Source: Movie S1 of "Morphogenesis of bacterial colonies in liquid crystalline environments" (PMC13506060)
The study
The authors grow non-motile, rod-shaped bacteria in nutrient broth with or without disodium chromoglycate (DSCG), a non-toxic compound that turns the solution into a nematic liquid crystal, and ask whether the surrounding fluid affects the form of the growing colony.

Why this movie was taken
It is the condition without liquid crystal, for comparison with growth in DSCG. The cells are E. coli W3110 lacking the flagellar regulator flhDC, so they cannot swim. They make green fluorescent protein throughout the cytoplasm, so green marks the cells. They are in LB medium without DSCG, in a thin, flat, sealed channel 25 µm high, at about 30 °C, filmed by confocal fluorescence microscopy. Single panel; the paper does not say whether each frame is one plane or a projection. The printed clock reads 141 min in the first usable frame and 720 min in the last; frames appear to be about 3 min apart (inferred from the frame count). Scale bar 50 µm.

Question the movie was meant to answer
How are non-motile cells arranged in space, and how does this change over time, as they multiply in ordinary liquid medium?

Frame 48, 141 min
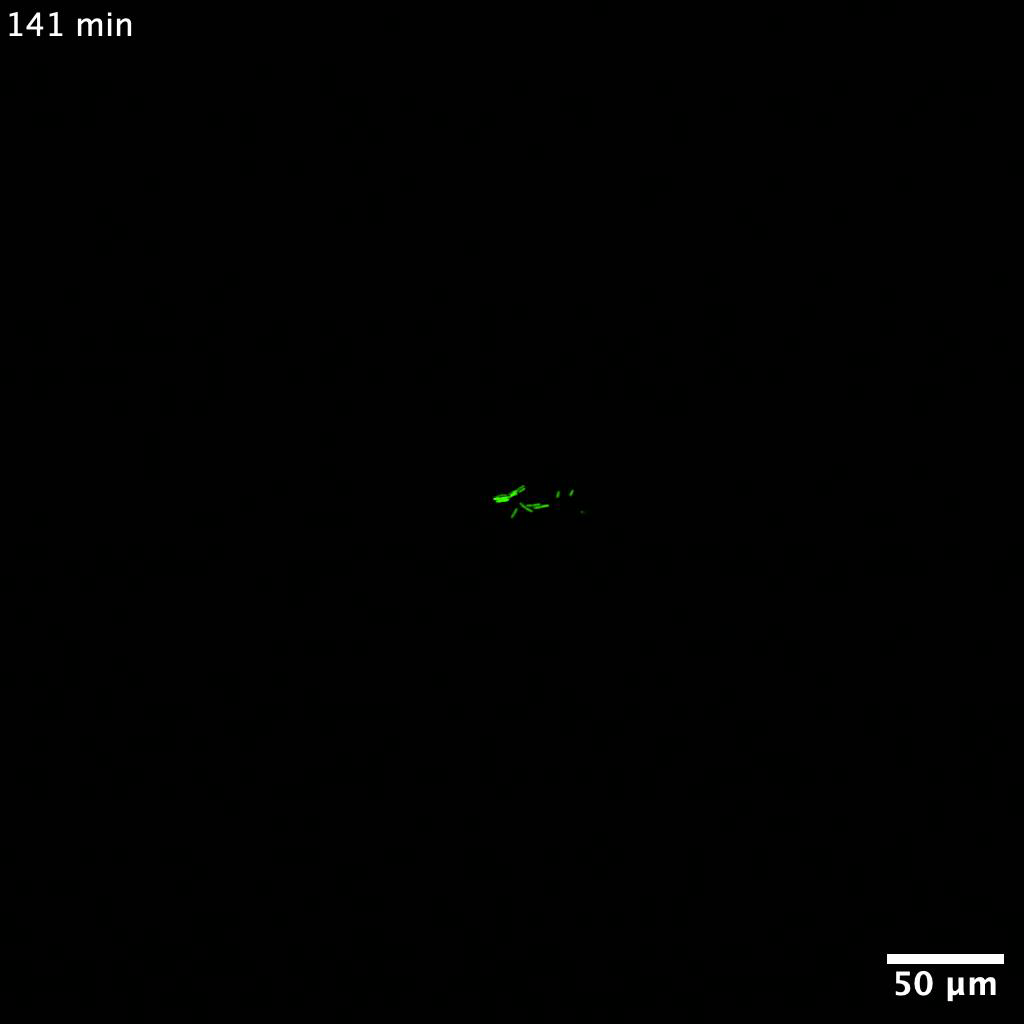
These E. coli are rod-shaped cells that lengthen by inserting new wall along their sides, then divide at mid-cell, leaving two daughters end to end on a shared axis. Without FlhDC, the master activator of flagellar genes, they build no flagella, so only Brownian motion, settling, fluid flow and the push of growing neighbours can move them. Cytoplasmic GFP marks each cell body. LB is a simple liquid with no orientational order, so nothing in it should hold sister cells in line; in the DSCG nematic, by contrast, elasticity could. This control therefore asks whether daughters drift apart and lose their shared orientation as they multiply, or stay together.

The visible founders, dim at first, are two rods meeting end to end at 0 min. Their joint bends to a near right angle by 21 min, and one rod sits apart by 45 min, so sisters lose their common axis early. By 141 min about two and a half doublings have given roughly twelve cells spread over about 40 µm in an otherwise empty field. Most still lie within about 30 degrees of the cluster's long axis, but several point steeply across it, and some are already separated by fluid. The short or dim spots at one side are probably rods tilted out of the plane or lying at another depth of the 25 µm channel.

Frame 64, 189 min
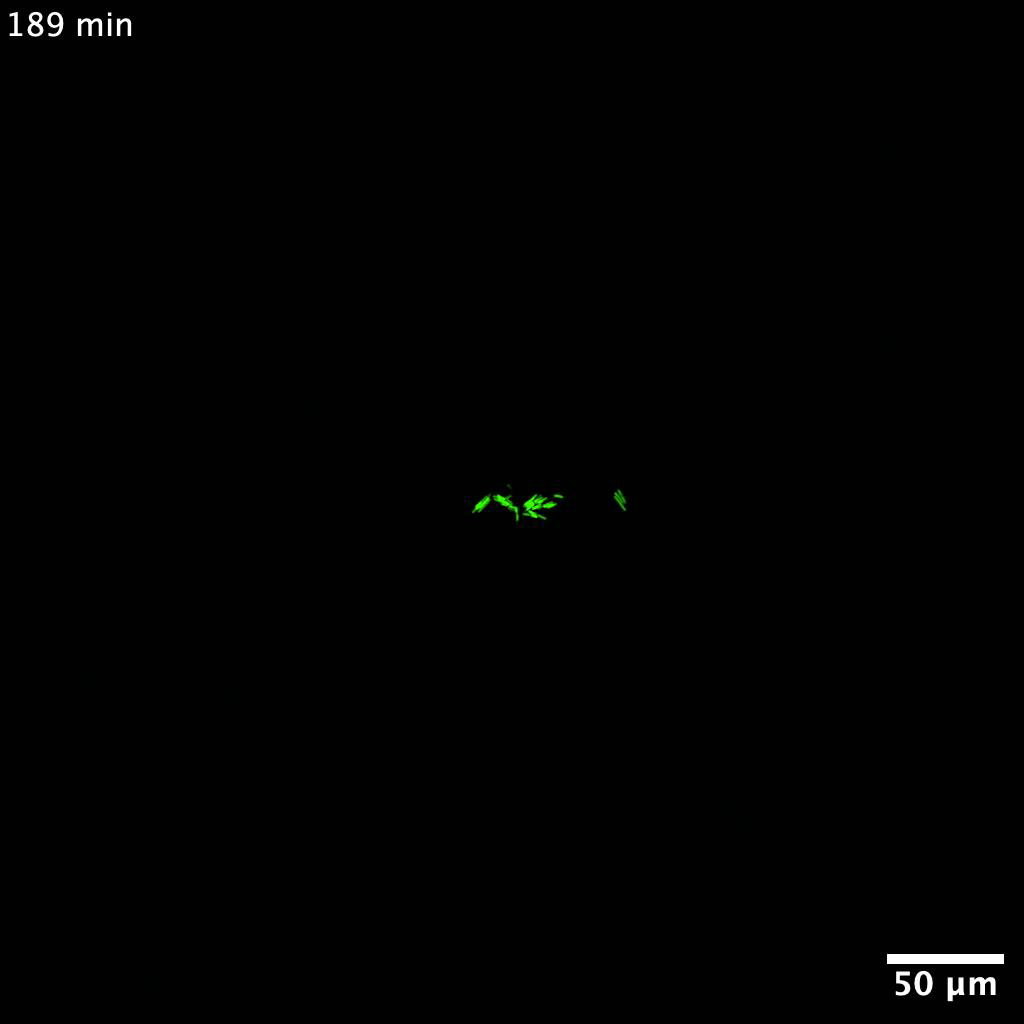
The cells keep growing and dividing, and by 189 min there are roughly 25 rods, about one doubling, although overlap and cells at other depths make the count approximate. Daughters do not hold a common axis. The main cluster, still about 40 µm long, is a jumble of rods, some side by side and others meeting at steep angles. A few cells at one end parted from it and swung to new orientations before lying close again. At the other end, outlying cells moved away, and a nearly parallel bundle of about three rods now lies about 20 µm from the cluster.

Without flagella, this rearrangement probably comes from Brownian rotation, pushing between growing neighbours and slight flow. Cells still come and go singly: at 162–168 min one outlying rod was up to about 18 µm from the other, yet by 171 min two rods lay side by side again, although the returning one cannot be proved to be the same cell. Since then the outlying bundle has kept its place, and the cluster has not dispersed. Freely suspended rods of this size should diffuse tens of micrometres in 48 min, so many cells are probably weakly held by the channel wall or by each other. LB lets sisters turn apart, but separation is so far incomplete.

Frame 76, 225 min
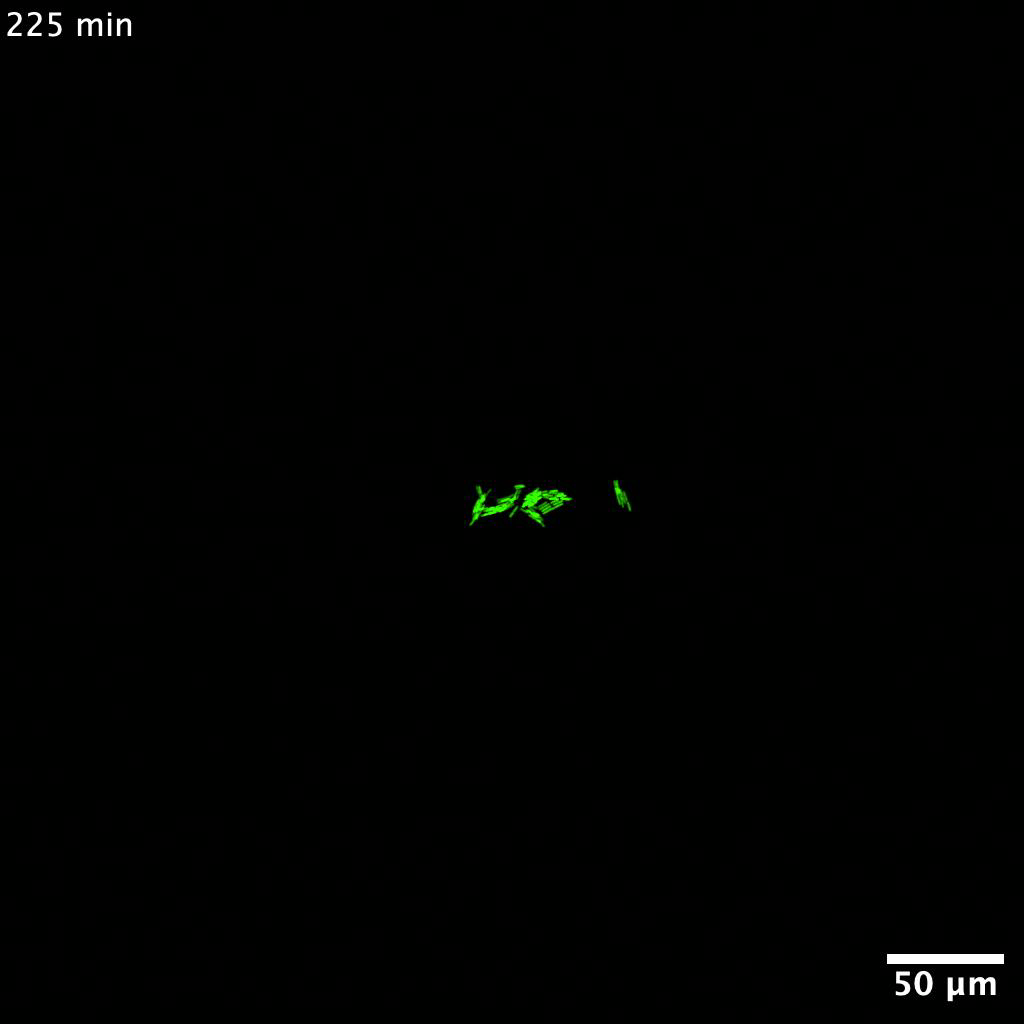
The cells went through roughly one more round of growth and division in these 36 min, and the cluster now holds about 45 rods, though overlap makes the count approximate. The offspring stayed close: the cluster lengthened only from about 39 to 44 µm while its gaps partly filled. The outlying bundle has grown to about five overlapping rods at the same spot, so it multiplies in place. This strengthens the case that cells are weakly held by the wall or by each other.

Local order is appearing: several rods lie flank to flank in a neat raft, while adjacent groups point elsewhere. Daughters probably slide alongside each other as they elongate, helped by crowding and perhaps surface adhesins, which this movie does not test. Between the raft and the far end, a group of rods now slopes the opposite way, so contacts still allow turning. Alignment thus extends over only a few cells, with no strong shared direction across the colony.

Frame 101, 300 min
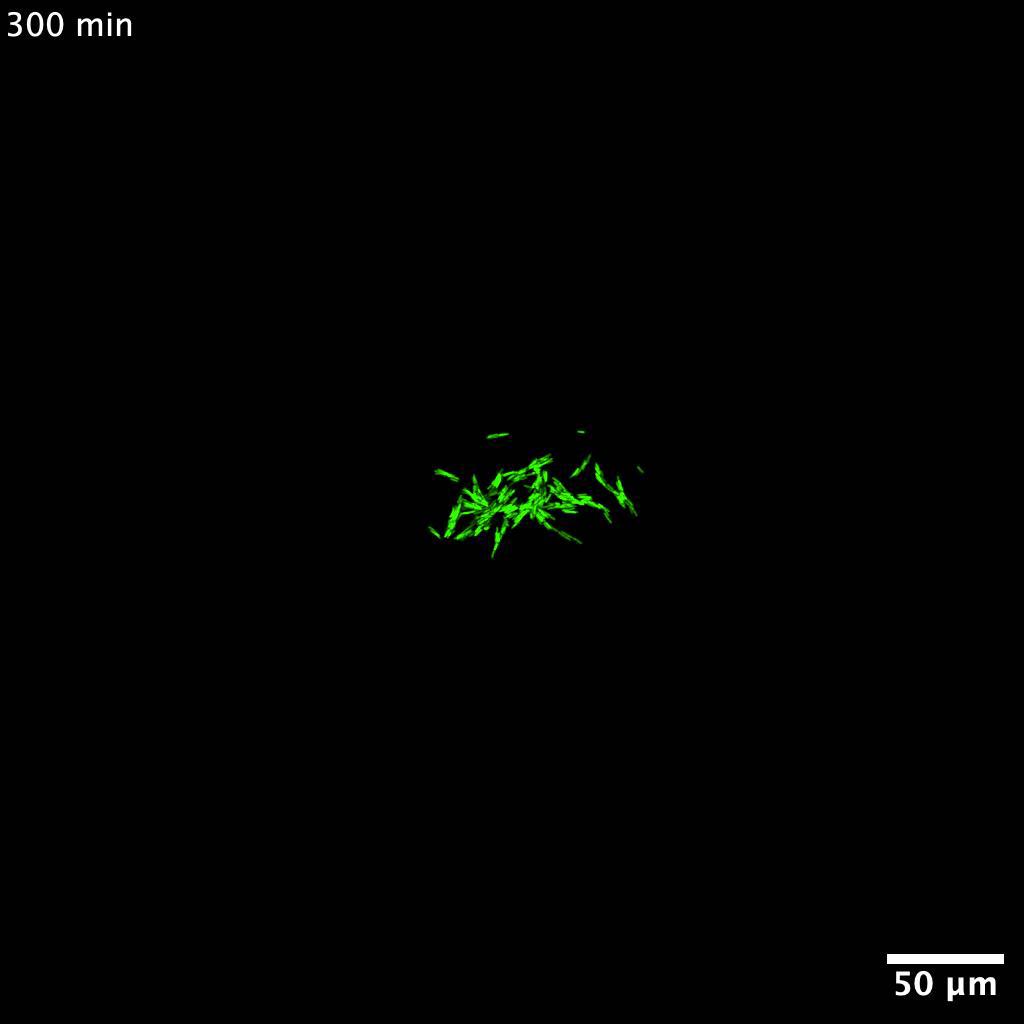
The colony is now spreading as well as multiplying: it grew from about 45 rods to very roughly 150, consistent with 1.5 to 2 doublings in 75 min, while its main body widened from about 44 × 18 to 78 × 44 µm. Because this envelope grew faster than cell number, the cells are loosening, not packing into a tight mass. The raft seen at 225 min was short-lived; by 249–264 min its rods had splayed into small bundles at steep angles, and bundles now jut outward from the edge. The outlying bundle likewise opened into two diverging strands, with the main body now nearly reaching it.

Growth pressure, Brownian turning and weak contacts probably drive this together. Free cells can also be recaptured: a small pair below the cluster drifted out to about 13 µm by 237 min, turned, came back to the edge by 246–249 min and lay against it again after one more brief gap. Another pair above it stayed within several micrometres from 264 min while turning almost crosswise, as if loosely held. LB thus lets sisters reorient freely, and alignment remains confined to small bundles.

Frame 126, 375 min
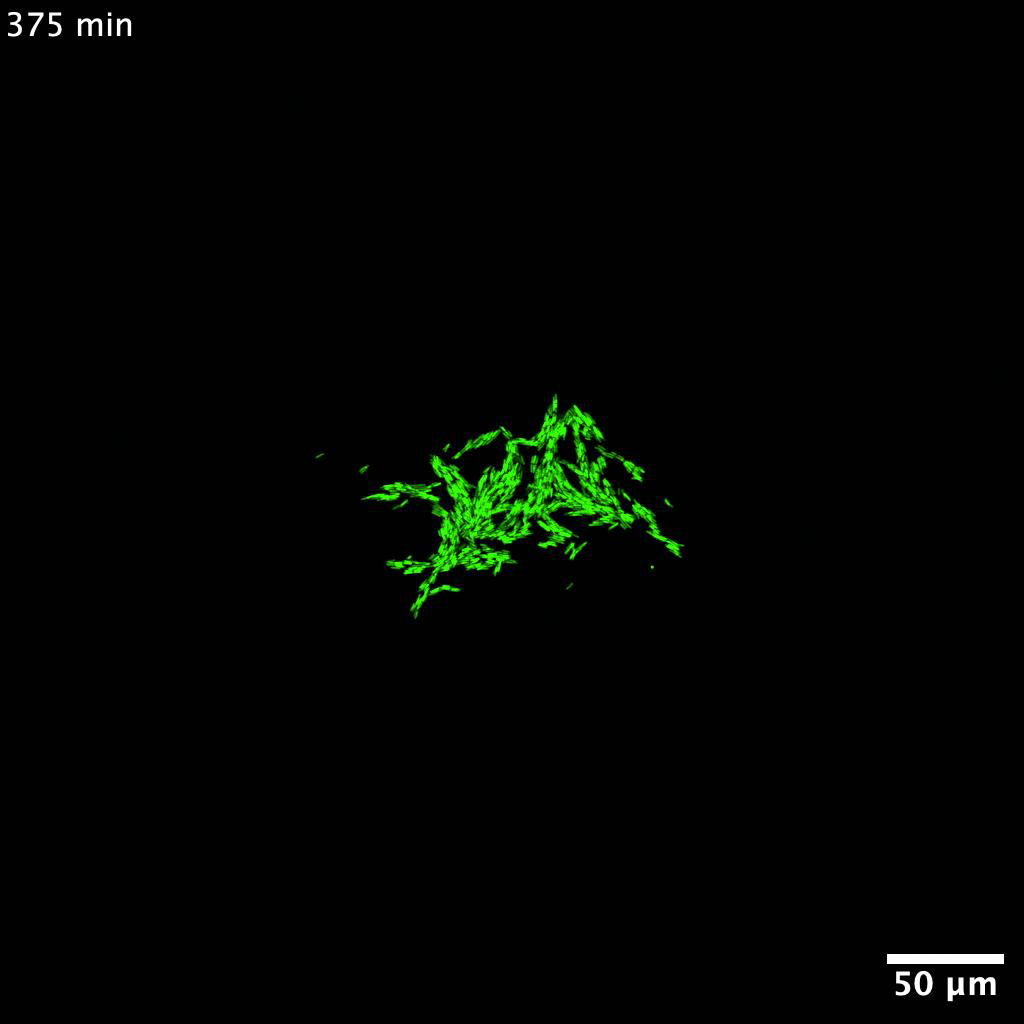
The colony is now growing as a connected, branching network. It went through roughly 1.5 to 2 more doublings, to perhaps 450 rods, and its span increased from about 90 × 45 to 135 × 95 µm. Most offspring stay attached, with only a few single rods outside, although cells at other depths could be missed. Rods within each strand lie mostly along its length, so daughters probably extend and thicken strands as they elongate.

The network also gains by joining. A bundle beside one flank turned, touched the edge by 324 min and became part of an arm that persists, growing thicker more than longer after 351 min. The once-separate group above multiplied into a slender bundle, and by 372–375 min one end met the colony through a short hinge of one or two rods.

This tempers my earlier account of loosening and free reorientation: loose groups turn, but once they touch, contacts often hold. Adhesins are a plausible cause, untested here. Alignment now reaches tens of cells along strands, yet strands point many ways around cell-free gaps.

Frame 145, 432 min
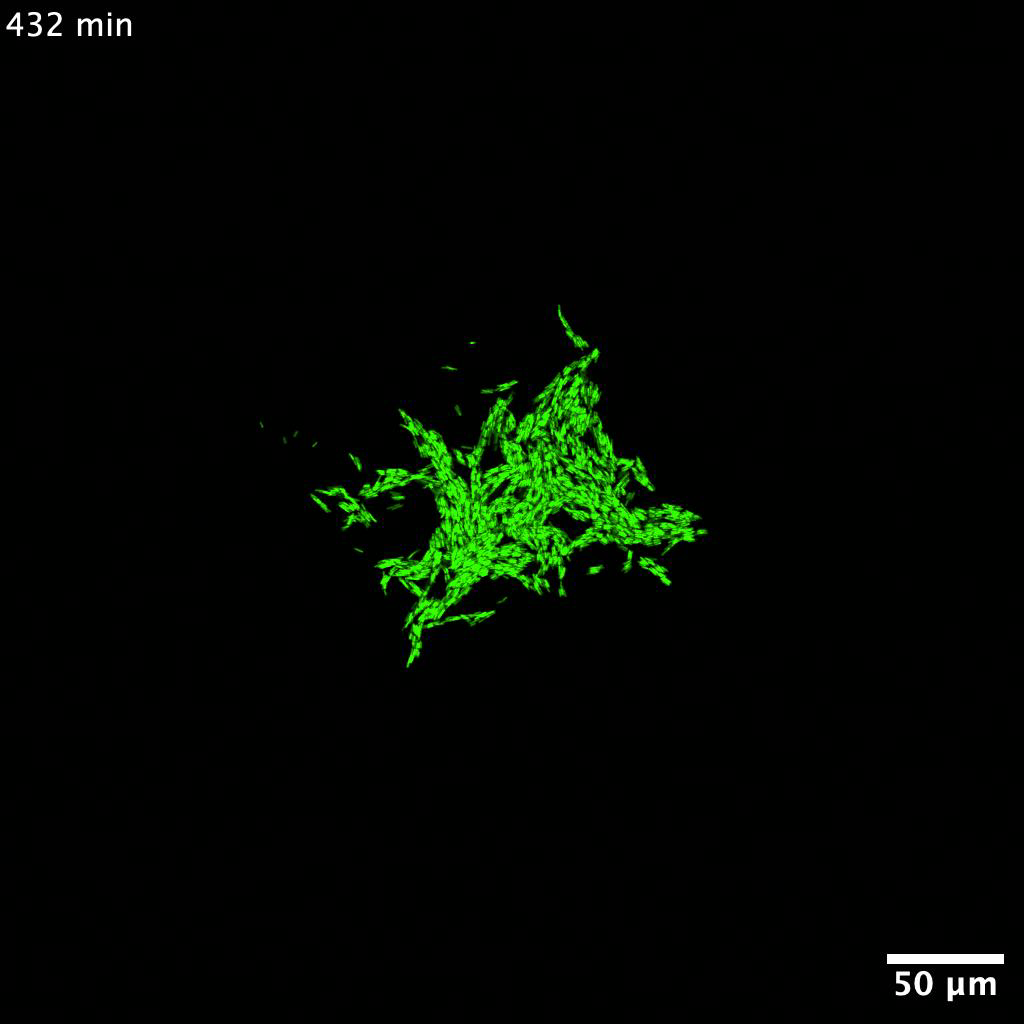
The colony is filling in its own gaps faster than it opens new ones. Cell number rose to very roughly 900, consistent with about one doubling in 57 min, and the span grew from about 135 × 95 to 170 × 155 µm, arms included. Strands thickened and merged, so by 414 min most of the interior was a near-continuous mesh with only small holes. Growth in the crowded core probably also pushes the arms outward.

Thin strand ends behave differently, breaking and rejoining. One snapped off the right-hand arm at 381 min, swung round, touched the arm again at 393–399 min, then parted once more by 405 min and stayed as a separate group beside it. A short chain at the lower tip came off by 378 min, drifted and turned nearby for some 20 min, then caught the edge again by 402 min and settled alongside. The far left arm frayed, and a new strand at the top grew outward from a kinked joint. My claim that contacts then hold therefore applies mainly to thick bundles, where each cell has many neighbours. Rods align within bundles, but still without a shared direction.

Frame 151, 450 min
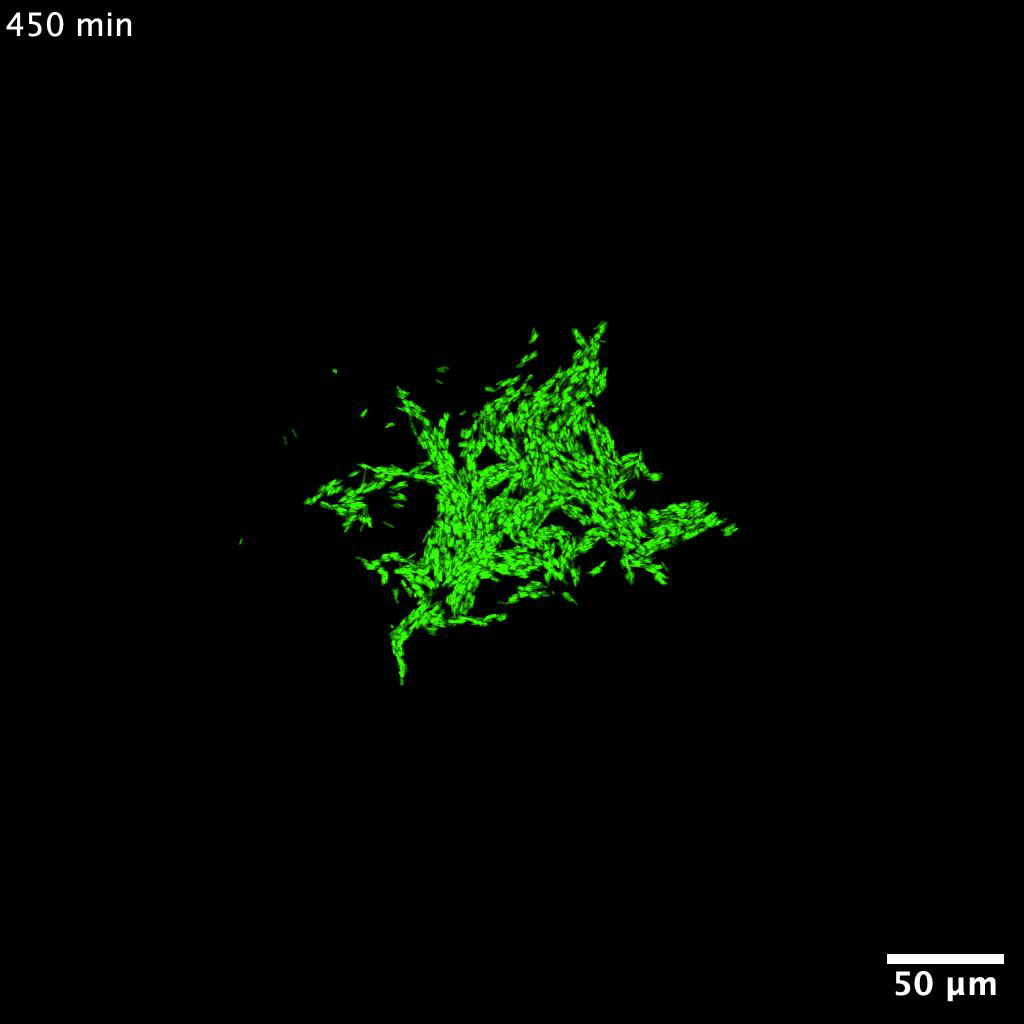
The colony keeps thickening its core while its thin outer strands break and are recaptured, in 18 min that is only a fraction of one doubling. Its right arm advanced about 8 µm and tilted as it did so; growth along its aligned rods, with pushing from behind, probably drives this. The full span reaches about 185 µm, up from 170 µm, partly because a small free group that had hovered beyond the arm since about 441 min came up against its tip. A strand on the upper flank merged into the main mass, closing the gap between them, although several interior holes persist.

The new strand at the top swung over by 435 min and broke by 441 min, leaving a short stub. The freed piece rotated as a unit and was no longer recognisable by 447 min; small groups near that flank may be its remains. Small groups also separated from the lower edge. Such narrow joints probably yield easily to Brownian motion or slight flow.

Separation can reverse: the group that had parted from the right arm merged with the arm's base by about 447 min.

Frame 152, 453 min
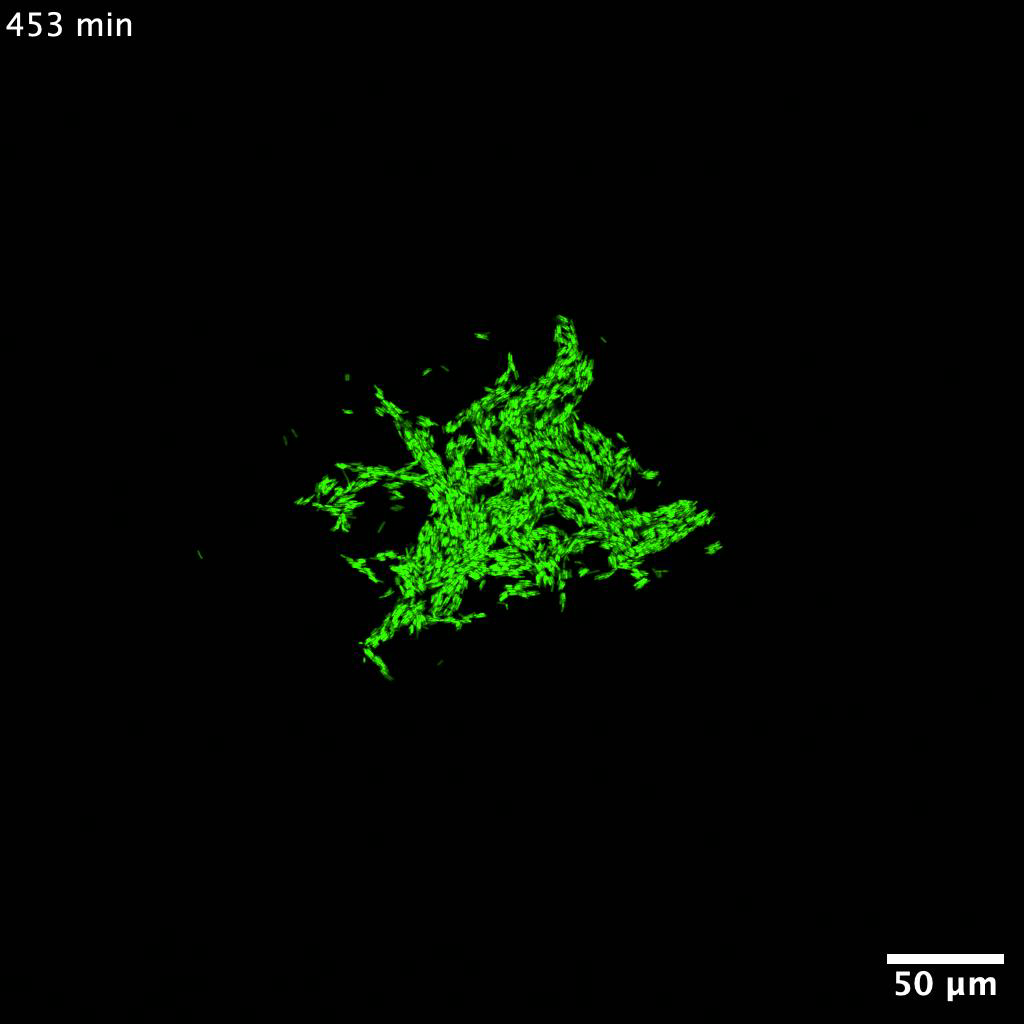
The colony is deforming as a soft, connected body, and much too fast for growth to explain, since 3 min is only a small fraction of a cell cycle; in the preceding 3 min most parts had moved less than 1 µm. Every part shifted toward the left-arm side, but by different amounts: the centre and left arm by about 3 µm, the right arm and lower left flank by about 8 µm, the upper-left strand and lower joint by about 10–12 µm, and the tip of the upper horn by about 18 µm as it bent and its fork closed into a single curved end. A dim pair outside the colony kept its place, so the stage did not simply drift.

A brief flow through the channel probably dragged the freer parts while wall contacts held others; a lone cell beyond the left arm moved about 18 µm the same way. The left trunk bent yet stayed intact, and several interior holes persisted, so crowded bundles hold together as they deform. Thin joints yield: the lower chain folded sharply at a narrow kink. The small group at the right arm's tip was left about 14 µm away, so that touch had not become a firm contact.

